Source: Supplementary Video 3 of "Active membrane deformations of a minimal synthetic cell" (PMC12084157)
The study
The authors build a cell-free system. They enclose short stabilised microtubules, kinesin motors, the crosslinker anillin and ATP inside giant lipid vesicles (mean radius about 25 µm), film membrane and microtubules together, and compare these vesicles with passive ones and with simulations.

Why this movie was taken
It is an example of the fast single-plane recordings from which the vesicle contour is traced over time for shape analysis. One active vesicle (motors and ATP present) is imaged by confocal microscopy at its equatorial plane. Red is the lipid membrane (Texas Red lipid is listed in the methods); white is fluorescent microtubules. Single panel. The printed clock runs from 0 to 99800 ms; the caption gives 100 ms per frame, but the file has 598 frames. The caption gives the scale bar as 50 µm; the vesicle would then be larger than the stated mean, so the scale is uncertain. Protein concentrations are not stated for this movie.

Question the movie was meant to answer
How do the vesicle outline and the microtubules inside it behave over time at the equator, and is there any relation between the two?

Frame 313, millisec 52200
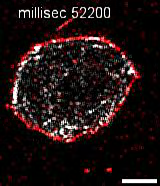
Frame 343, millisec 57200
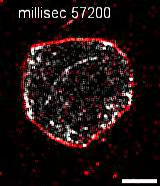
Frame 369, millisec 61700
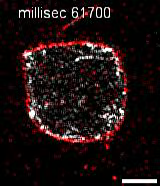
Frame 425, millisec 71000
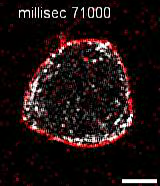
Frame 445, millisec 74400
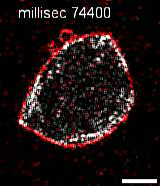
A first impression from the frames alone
A lower-right lipid tube points toward, and may join, an external lipid spot. Seen: a filament-free tube projects from the lower-right rim at about 55.5-65.5 s. At 59.7 s a faint dotted vertical lipid trace seems to run between the rim and the outside spot below, and at 61.7 s the tube still points roughly that way. Known: a point force on a slack membrane draws a thin tube. Inference: this tube may be a tether held from outside rather than pushed by microtubules, and the lower-right corner there sharpens before filaments fill it, as an external load would allow. The trace is near noise level.

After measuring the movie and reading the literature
Short lipid stub, no visible join to spot
A short, filament-free bit of lipid sticks out of this synthetic cell for about ten seconds, but averaged frames show no unbroken lipid line joining it to the bright spot below; a separate drifting speck and, briefly, some faint signal near the spot account for most of the apparent trace.

What could not be tested comes first: a single plane cannot show a tether above or below focus, and nothing here tests force. One result also went against my reading: in frames 353-362 the half of the lane next to the outside spot is brighter than 99% of background.

The first reader saw a filament-free tube at the lower right, pointing at a lipid spot outside and perhaps joined to it, and proposed an outside pull on the membrane.

The stub is real, as one event in one vesicle. Averaged frames show a short lipid projection leaving the rim at about 55 s, reaching five to eight pixels, becoming a compact spot against the rim and fading by about 65 s. It shows no microtubules beyond channel spill-over: its green-to-red ratio is 0.18-0.28, near that of outside lipid specks, against 0.9 where microtubules are dense.

A continuous join was found in 0 of 3 time windows. Five of six gaps along the moving stub-to-spot lane are at background; the sixth is the exception above, and the other half of the lane is empty in that same window. The test could have found a line: a synthetic one of peak 10 was recovered in every window, while a real lipid line on this vesicle has peak 70-75. Much of the signal midway is a separate speck that later drifts away.

The spot shows no sign of acting as an anchor. It was present over 120 frames before the stub and drifted 10 px in the 54 frames before it, 7 px in the 54 during it. Stub and spot do fade within about the same three seconds, which a tether or a shared change of plane could each give; two other specks faded somewhat earlier.

The claim that the corner sharpens before filaments arrive is not borne out. Turning rose from 24 to 45 degrees between frames 370 and 380, while microtubule signal there rose from 1.02 to 1.35, and the corner outlasted the stub. This agrees with the paper's relation between microtubule density and outward radius, without showing cause.

The likeliest account, inferred, is a small tubule or attached vesicle moving through focus beside drifting specks. The paper mentions rare transient tethers and shows filament-filled tubes; Fig. 5 and the supplement pages read add no outside tether. Hollow tubes pulled from outside are known, with a motor-coated surface. None of 4 other movies shows a joined stub. Little remains to pursue without z-stacks.

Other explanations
1) Tether to spot O, thinner than the detection floor or partly out of plane: about 7%. For: spot-side signal at 353-362, near-simultaneous fading, steady stub-O distance. Against: stub-side gap empty in that window, no continuous line in any window, O drifts alike without a stub. Recoil after loss could not be tested, since O itself fades.
2) Tube pushed out by microtubules, filaments since withdrawn or too few to detect: about 15%. For: the paper's poking mechanism; filaments just inside the rim. Against: no filament signal above spill-over in the stub.
3) Free vesicle docking on the rim: about 15%. For: speck E at (106,150) vanishes as the stub appears (frames 325-333). Against: the stub grows out from the rim.
4) Corner sharpened by outside load before filaments arrive: about 5%. Turning angle at lower right: 28 (365), 24 (370), 32 (375), 45 (380), 57 degrees (400). Microtubule signal in a fixed corner region: 0.95, 1.02, 1.22, 1.35, 1.39. The two rise together and the corner outlasts the stub. One corner, sampled every 5 frames: this argues against 'before filaments' but does not show that filaments cause it. Before frame 370 the tracked corner jumps between places, so the early angles are less sure.

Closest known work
PMC12084157 (source, opened): nearest; same system, transient tethers and tubes. Differs: its illustrated tubes are filament-filled and pushed from inside, the stub here is short and filament-free. PMC8832490 (opened, passages): hollow nanotubes pulled from giant vesicles from outside by actomyosin on a motor-coated surface; no such surface described here. PMC9407364 (opened, passages): encapsulated bacteria push filled tubes from vesicles, more often after deflation. PMC11483911 (opened, no matching passage). PMC6081385 (abstract only): inward nanotubes on deflated vesicles. Left as new: nothing beyond one undescribed, unexplained stub.

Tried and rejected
Removing repeated frames: no exact duplicates after compression, so all were averaged; they are not all independent. Threshold contour absorbed the stub, so a check corner values were replaced by a radial path fit. Stub axis fit flips sign and is not used. Tracks of P and Q merge after frame 383 and T locks on the rim after about 389; not used beyond. My earlier statement that O moves little is withdrawn: it drifts 7-10 px in 54 frames with or without the stub.

